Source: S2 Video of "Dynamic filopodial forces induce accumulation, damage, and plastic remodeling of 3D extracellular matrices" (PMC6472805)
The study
The authors embed human cells in three-dimensional gels of fluorescently labelled collagen I or fibrin, image the gel by confocal microscopy, and compute how the matrix moves over time. They combine this with computer models of fibre networks and of continuous materials.

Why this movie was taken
It follows the matrix from shortly after seeding, in cells not pre-treated with the actin inhibitor Cytochalasin D, so that timing is not affected by drug washout. MDA-MB-231 breast cancer cells expressing LifeAct are in 1.5 mg/mL collagen I; a companion movie uses 3 mg/mL. The grey image is labelled collagen (maximum-intensity projection of a z-stack). Overlaid arrows and colours show cumulative matrix displacement from digital image correlation; the colour bar runs from 0 (dark blue) to 12 (dark red) µm. The coloured map is cropped to leave out edge artefacts. Black outlines are cell boundaries traced from the LifeAct signal, drawn only in the first and last frames. One frame every 120 s, 62 frames, no printed clock. Scale bar 4 µm.

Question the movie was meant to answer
Does the collagen around the cells move after seeding, and if so when, where, in which direction and how far?

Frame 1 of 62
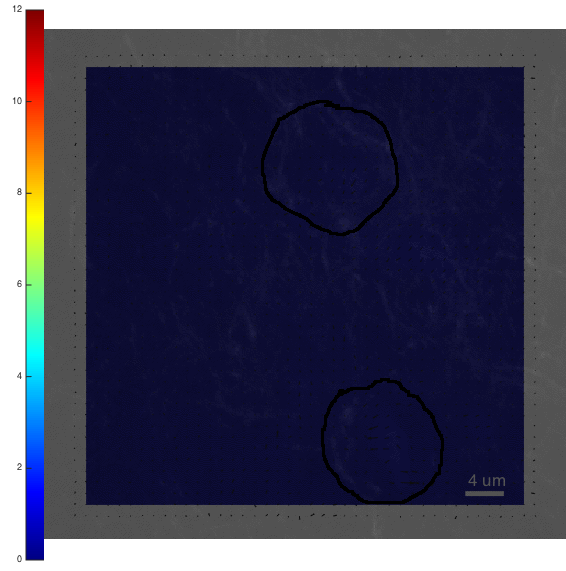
Two MDA-MB-231 breast cancer cells sit in a soft, sparse network of collagen I fibrils, shortly after seeding. In such cells, integrins bind the fibrils and couple them to cortical and protrusive actin, and myosin II pulls on that actin. Work in other collagen gels shows that cells can draw fibres inward this way. Because fibres stiffen under tension and buckle under compression, the pull can travel several cell diameters and may align collagen between neighbours. The experiment asks when this traction begins and how far it carries. Without Cytochalasin D pretreatment, onset should reflect the cells' own adhesion and spreading rather than recovery of actin after washout.

For now the cells are rounded and compact, about 12–14 µm across and roughly 15 µm apart, with no long protrusions in their traced outlines, as expected of cells that have not yet spread. The collagen forms faint, wispy strands with no obvious dense rim around either cell and no bridge between them. Strands inside the outlines probably lie above or below the cells, since this is a projection. Displacement is near zero everywhere, with only tiny arrows showing no inward pattern; as a cumulative measure it starts here, so this is the baseline and cannot exclude earlier pulling.

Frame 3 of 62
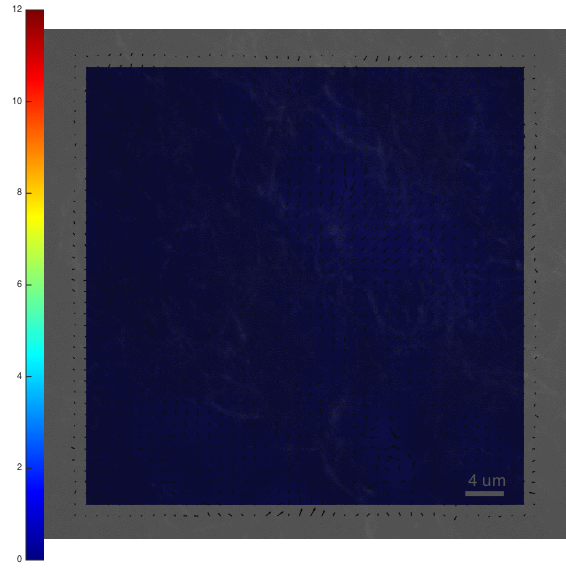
The upper cell has probably begun to pull on its collagen within about 4 minutes of the first frame. Fibrils beside and below it, on the side facing away from the still quiet region of gel, shift together obliquely toward the cell's lower margin, where a small collagen patch stands out. This displacement grows through both intervals but reaches only about 1 µm at most, so mainly slack is being taken up. Such an early start would fit integrin contacts already coupled to contracting actin, before any visible remodelling of the network.

The motion is one-sided rather than converging from all around, which suggests a few local attachments. Gel settling or a push from the cell could still contribute, but whole-sample drift cannot explain the difference between the two sides, because the map shows collagen on the opposite side barely moving. Around the lower cell, the short arrows inside its former outline are disordered and the nearby gel moves only faintly, so traction there is not established. No aligned bridge joins the cells.

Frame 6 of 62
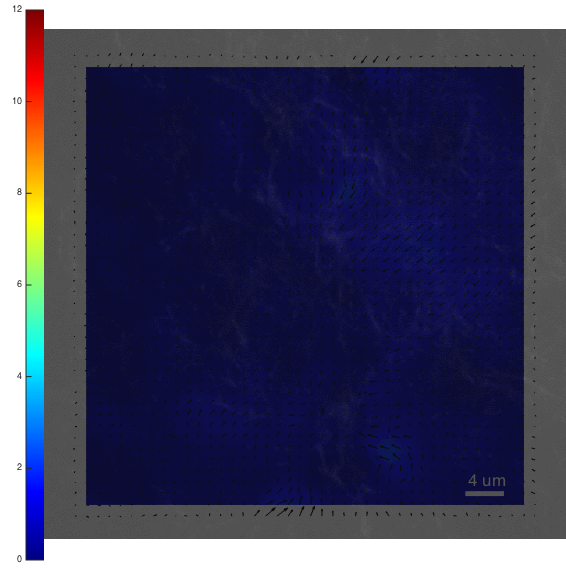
The upper cell is probably still reeling in collagen, and its pull now carries further into the gel. By about 10 minutes, fibrils on its active side move obliquely toward the small collagen patch at its lower margin. The motion has built up steadily and reaches roughly 20 µm out, though it is still only about 1 µm or less over most of that distance. Such long reach would fit tension passing along connected fibrils. The opposite side of the gel remains nearly still, so the load is still uneven.

Traction by the lower cell is now more plausible: the disordered arrows inside its former outline have turned mostly toward a collagen patch at its side, and gel beyond that patch drifts the opposite way, toward the cell. This convergence suggests early contraction, probably through myosin II. Local peaks near 2 µm lie within the former outlines, where sparse collagen makes tracking less reliable. No aligned collagen bridge links the cells.

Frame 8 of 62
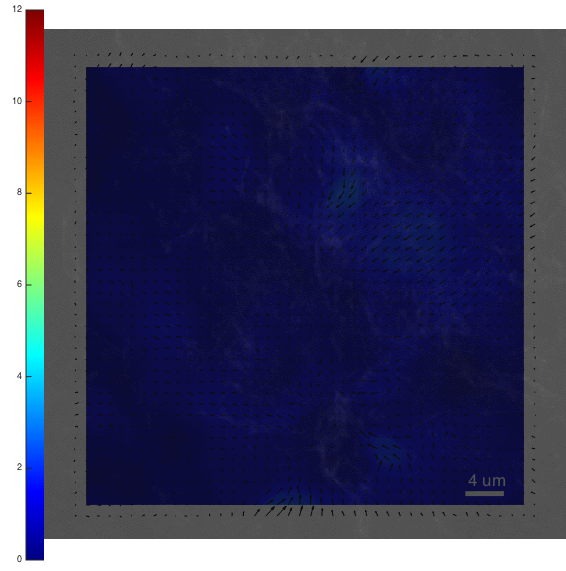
The cells' pull is probably becoming two-sided. By about 14 minutes, gel on the formerly quiet side has begun to move toward the cells, while collagen on the active side continues in the opposite direction. Two opposing flows argue for contraction between them rather than whole-sample drift. The new motion is still under 1 µm and becomes clear only in the latest interval, so it needs to persist. It could reflect new adhesions on that side, or existing tension finally removing slack from more distant fibrils.

The upper cell's pull strengthens steadily: displacement approaches 2 µm in the gel beside it and slightly exceeds that inside its former outline, so the signal no longer rests only on poorly tracked collagen inside the cell. Near the lower cell, the local peak hardly grows, but fibrils beyond its collagen patch turn from an oblique course to one aimed more directly at the cell, supporting traction there. That patch, only a few wisps at the start, has become denser and broader, so collagen is now visibly accumulating at the cell's edge. Fibrils between the cells remain sparse, with no aligned bridge.

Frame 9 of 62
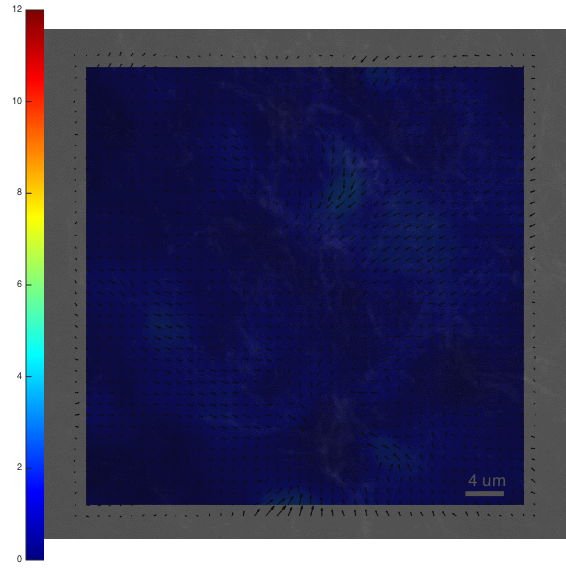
The two-sided pull now looks real: the motion on the formerly quiet side has persisted and strengthened over the latest 2 minutes. Fibrils there still shift obliquely toward the lower cell and the gap between the cells, while those on the opposite side keep moving the other way. This supports continued contraction, with slack in that part of the network probably being taken up so that tension reaches it.

The advance is patchy. One spot roughly 20 µm from the lower cell has moved perhaps 1.5 µm, more than some collagen nearer the cell. A simple elastic gel pulled by that cell alone would be expected to move less with distance, so load may travel along particular fibrils and bypass others. Local tracking error or an unseen cell out of plane could also explain it.

The upper cell's pull grows modestly, widening the moving zone near its former outline, while the peak beside the lower cell barely changes. No aligned collagen bridge is visible.

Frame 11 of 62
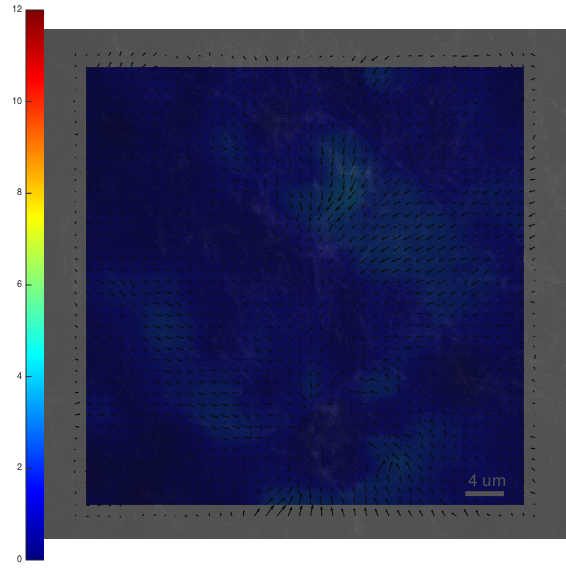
The lower cell's surroundings are now being drawn in from nearly every side, so contraction probably acts through several attachments. By about 20 minutes, fibrils converge on the collagen patch at its former margin from both flanks, from below and from the gap above, while the patch itself hardly moves, as expected where opposing pulls balance. The patch keeps gaining collagen, so convergence is compacting fibrils there. In a companion LifeAct recording of the same pair, actin is richest on this side of the cell from the start, which fits an off-centre focus of traction, and the cell is still round.

The moving gel grows steadily through both intervals, mostly by spreading: displacements of about 1.5–2 µm now fill more area, while the upper cell's peak, still inside its former outline, rises to about 3 µm. The distant spot now joins a belt of collagen leading toward the lower cell, which makes tracking error less likely and favours tension carried along connected fibrils. Between the cells, one or two faint strands run lengthwise, too weak to call an aligned bridge.

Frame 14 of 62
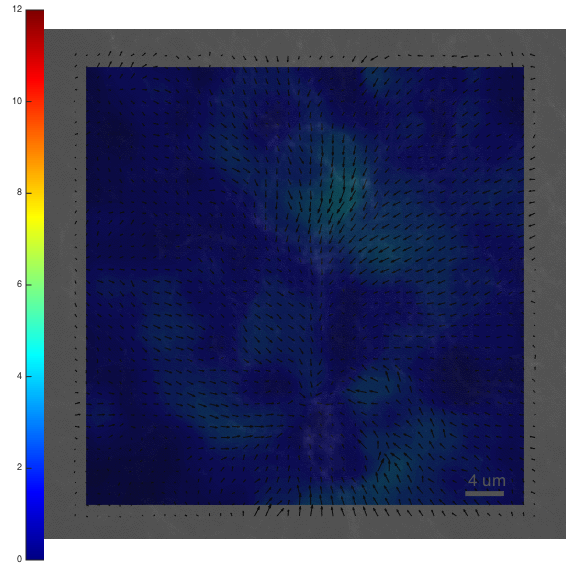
A thin collagen strand has formed in the gap, probably because the cells are pulling on the same fibrils. By about 26 minutes it runs straight down from the dense patch at the upper cell's lower margin, about 1 µm wide and fading roughly halfway to the lower cell. Collagen along its lower part moves toward the lower cell while its upper end moves little, so it is probably being stretched, which would straighten and align it. In the companion LifeAct recording the still-round upper cell has by now drawn out a small point where the strand begins, so a protrusion may hold it. A second, oblique strand leads from the lower patch toward collagen on the active side.

The lower cell's patch has become clearly denser and wider, as inflowing fibrils are compacted. A new zone on one side of the gap has been drawn obliquely toward it by about 2 µm, joining the inflow along that flank, while a small spot between the two flows barely moves. The upper cell's peak reaches nearly 4 µm, and gel on its formerly quiet side also moves in by about 2 µm, so its pull is no longer one-sided.

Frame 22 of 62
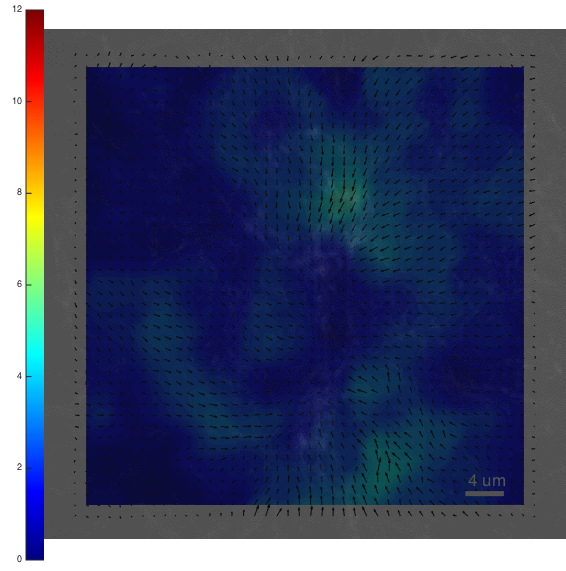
By about 42 minutes, the upper cell has packed collagen around much of its margin, probably by reeling in fibrils from several sides. The dense patch at its lower margin now continues into arcs that partly encircle a collagen-poor centre, and a fibre that earlier lay near its upper rim has been drawn across it. Displacement at its active margin has climbed steadily to about 5 µm. Since the companion LifeAct recording places these arcs within the cell's outline, the collagen is probably compacted against the cell surface, above or below it in this projection.

Around the lower cell, the patch has nearly stopped gaining collagen, although the belt leading to it strengthens to almost 3 µm. The map also reaches about 4.5 µm on the cell's other flank, but that peak lies inside its former outline, where there is little collagen to track. The strand persists at about the same brightness and can be traced further into the gap. Displacement toward the lower cell along it has shrunk, perhaps because the upper cell pulls back; in the LifeAct recording the lower cell has also begun sending short spikes into the gap.

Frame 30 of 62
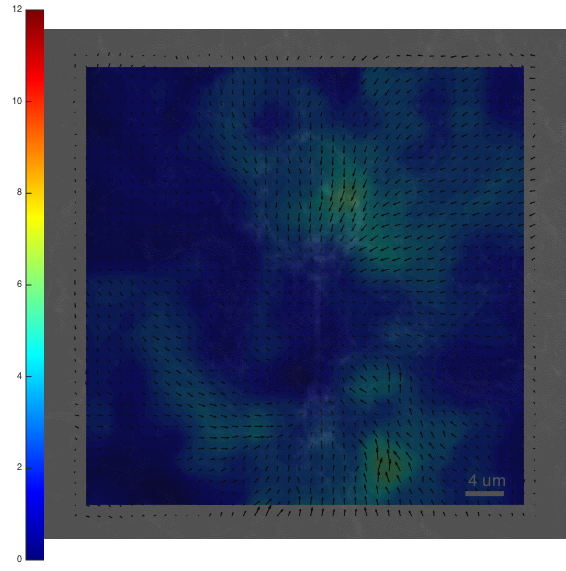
The upper cell is now almost ringed by compacted collagen, and the strand leading from it has thickened in signal, so both are probably loaded and still recruiting fibrils. By about 58 minutes, the strand next to the upper cell is roughly twice as bright as 16 minutes earlier, with little change in width, while its lower end still fades before clearly joining the lower cell's patch. That lower end has begun to swing toward the formerly quiet side. The small displacement along the strand is expected if opposing pulls nearly balance there. A fainter strand on its active side now makes the gap look forked.

Displacement at the upper cell's active margin rises to roughly 5.5 µm by about 50 minutes, then nearly plateaus, as does the amount of collagen packed near the cell. The map's peak within the lower cell's former outline climbs to a similar value, though sparse collagen makes it less reliable. The belt on the opposite flank strengthens slightly close to the cell and holds farther out, whereas the neighbouring zone beside the strand falls back. Some fibrils there have therefore partly recoiled, perhaps as load moved to the strand; tracking error is also possible.

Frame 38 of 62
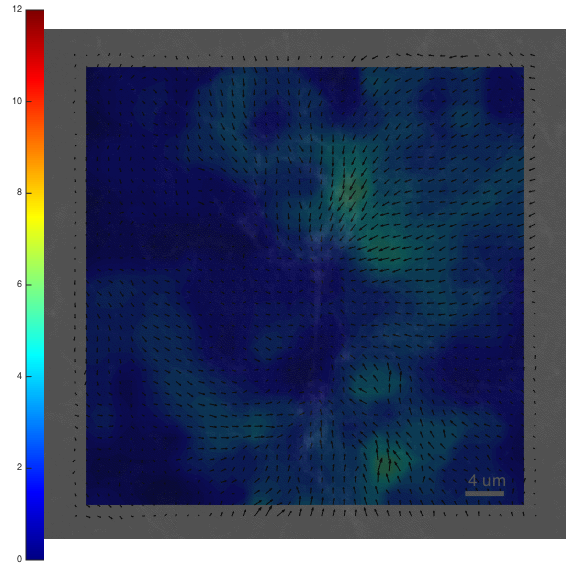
The two cells have probably settled into holding what they have gathered, with little further increase in peak displacement. By about 74 minutes the collagen around the upper cell forms a nearly closed ring about a collagen-poor centre, completed by an oblique band along its formerly quiet lower flank. The strand has persisted throughout the interval. It was brightest about 12 minutes ago and then eased only slightly, and its lower end now nearly lines up with the lower cell's patch, which has narrowed along the same axis. Sustained opposing tension would keep fibrils straight in this way.

The peaks at the upper cell's active margin and inside the lower cell's former outline stay just over 5 µm, so the network may have stiffened until it balances the cells' contraction. Lower down the upper cell's active side, outside the cell, collagen still creeps inward and now approaches 5 µm. Displacement inside the upper cell's former outline drops, perhaps because there is almost no collagen left there to track.

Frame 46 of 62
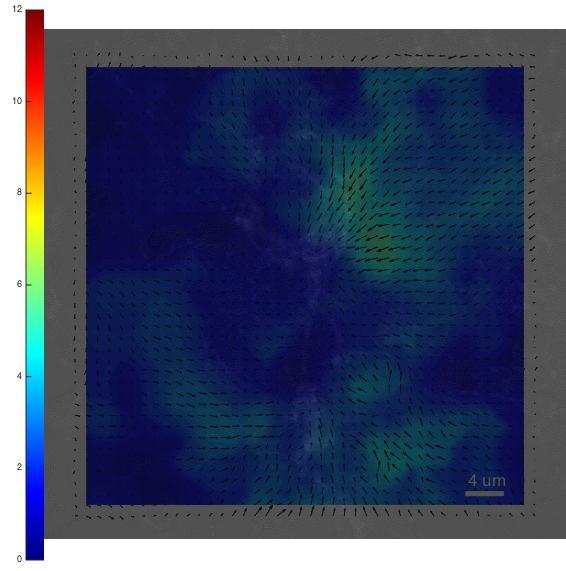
The cells are probably redistributing their pull rather than simply holding it. By about 90 minutes, collagen at the lower end of the upper cell's active side has been drawn in by about 5.5 µm, slightly more than at the older peak on the cell's margin. It got there by a steady climb over the whole interval, so the strongest inflow now spans a longer stretch of the cell's side. New or strengthened attachments nearer the gap could do this. Elsewhere, bead tracking around an MDA-MB-231 cell in collagen showed contractile output swinging by about 50% over time [PMC3316584].

The map's peak within the lower cell's former outline falls from just over 5 to about 4 µm, while the remaining motion there turns more obliquely toward the collagen patch. This could be recoil or redirection, but there is little collagen at that spot to track.

The strand keeps its brightness and width of roughly 1–1.5 µm. It is tilted more than before because its lower end has shifted toward the formerly quiet side together with the lower cell's patch, and it still fades before reaching that patch. The ring around the upper cell is maintained.

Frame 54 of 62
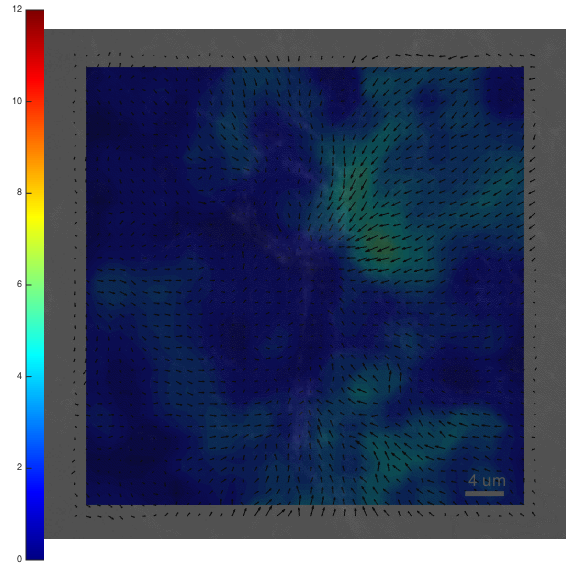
The upper cell holds its pull while part of the gel on the other side slackens. By about 106 minutes, displacement on its active side stays between 5 and 5.5 µm, so traction there is maintained rather than increasing. The belt leading to the lower cell on the formerly quiet side falls from a little over 3 to about 2.5 µm close to the cell. Some fibrils have probably recoiled as attachments let go or load moved elsewhere.

The strand still runs straight from the upper cell's ring toward the lower cell's patch, no wider than before but not brighter, and next to the upper cell it dipped and only partly recovered within the interval. Brightness in a projection is therefore poor evidence for a change in its tension. It continues to shift sideways in step with the lower patch, which has become narrower. The fainter strand on its active side now stands out lower in the gap, so more than one fibre path may carry load.

The ring remains nearly closed, with its densest parts along the active margin and the oblique band on the formerly quiet lower flank. The fibre crossing the upper cell's former outline is the one drawn in much earlier.

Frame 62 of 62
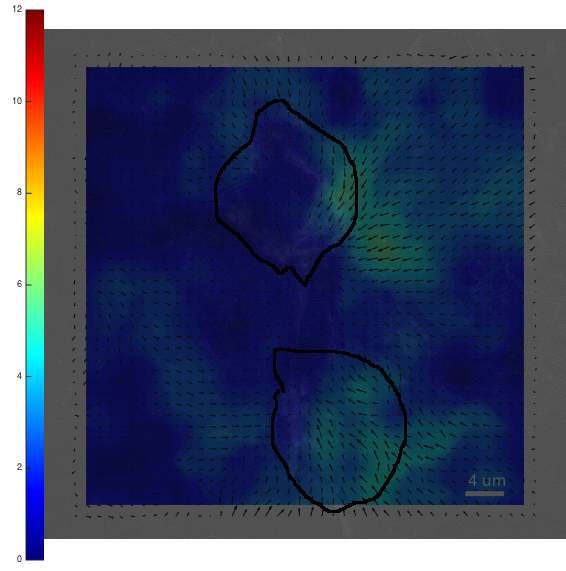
By the end, about 122 minutes, both cells have enlarged and spread toward each other while largely holding their traction. The returning LifeAct outlines put the upper cell at nearly 20 µm long, with a point at its lower margin right where the strand begins, and the lower cell at about 17 µm. The gap is now only 6–7 µm at its narrowest. The centres have come about 4 µm closer, from roughly 29 to 25 µm, and the facing edges have advanced while the far edges have not followed, so the cells have mainly elongated toward one another. A protrusion attached to loaded fibrils would explain the point. Both outlines also lie 4–5 µm toward the formerly quiet side, but collagen at every border of the field has slid the same way by about 2.5 µm on average, so much of that sideways shift is sample drift.

The ring and the lower patch now project inside the cells, supporting compaction at their surfaces. The main strand is somewhat fainter, and the second strand still diverges beside it.

Peaks on the upper cell's active side stay near 5.5 µm. Collagen within the lower cell's outline moves further toward the gap, to roughly 4 µm, while the belt opposite holds near its lowered level. Inward movement thus began within minutes, grew for about an hour, then mainly redistributed.

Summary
Two MDA-MB-231 cells draw the collagen around them inward, pack it against themselves and concentrate some of it along the line between them. Integrins coupled to actin and myosin II probably do the pulling, though none was tested here. The cells start rounded, about 15 µm apart, in sparse fibrils. Motion appears beside the upper cell by about 4 minutes and becomes two-sided by 14–16 minutes, while collagen is already gathering at the lower cell's edge. By about 26 minutes a thin strand is present in the gap; it brightens until about an hour and then persists, slowly fading. Collagen forms a nearly closed ring around the upper cell by 58–74 minutes. Displacement rises to about 5.5 µm by 50–60 minutes and then levels off while the load seems to redistribute: the belt toward the lower cell slackens and the upper cell's active side takes up more. By 122 minutes the cells are larger and 6–7 µm apart, and the upper one has a point where the strand begins. A companion LifeAct recording of the same pair shows both cells still nearly round through most of the first 40 minutes, so much of the collagen was drawn in before the cells had spread far.

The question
Yes, the collagen moves after seeding. The first directed motion appears by frame 3, becomes two-sided by frames 8–9, is widespread by frame 14 and reaches its peak range, about 5.5 µm, by frames 25–30. Much of it runs toward the cells and the gap between them, and it reaches roughly 20 µm out. It is uneven: the upper cell's active side moves most, while collagen on its opposite side and along the strand shows little net displacement. The movie answers when, where, which way and how far fairly clearly for this pair, with three limits. Some of the largest values lie inside the projected cells, and the lower cell's peak sits where there is almost no collagen to track. Lengths are uncertain, because the scale bar in the companion recording of the same cells implies distances about 1.25 times larger. Movement before frame 1 is unknown.

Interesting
1. Both cells end 4–5 µm toward the formerly quiet side, but the collagen at all four borders of the field slides the same way by about 2.5 µm on average. Much of the shift is therefore sample drift, which the displacement map seems largely to have had removed, and it is weak evidence for migration. What remains clear is that the cells approach: their centres close by about 4 µm and their facing edges advance. Drift-corrected outlines in every frame, with and without the myosin inhibitor blebbistatin, would show whether matrix pull precedes and guides that spreading.

2. Collagen piles up near the upper cell roughly fivefold by about 50 minutes and then stops increasing, at about the time displacement levels off; the lower cell's patch saturates sooner, by about 30 minutes. Network models predict dense, aligned bands between contracting cells when fibres collapse in compression [PMC11244807]. Stiffening, exhausted slack or limited adhesion could each set the plateau. My confidence is moderate, because the collagen signal is faint under the map. Raw stacks measured with crosslinking raised or lowered would separate these.

3. Cumulative displacement falls in some regions while holding or rising in others (frames 16–62). Attachments may slip, leaving part of the deformation elastic and recoverable, and in poorly connected networks force may run along a few chains [PMC9280074]. My confidence is moderate, because tracking may fail in sparse gel. Embedded beads, imaged with an adhesion marker and then after late Cytochalasin D, would separate recoil from permanent remodelling.

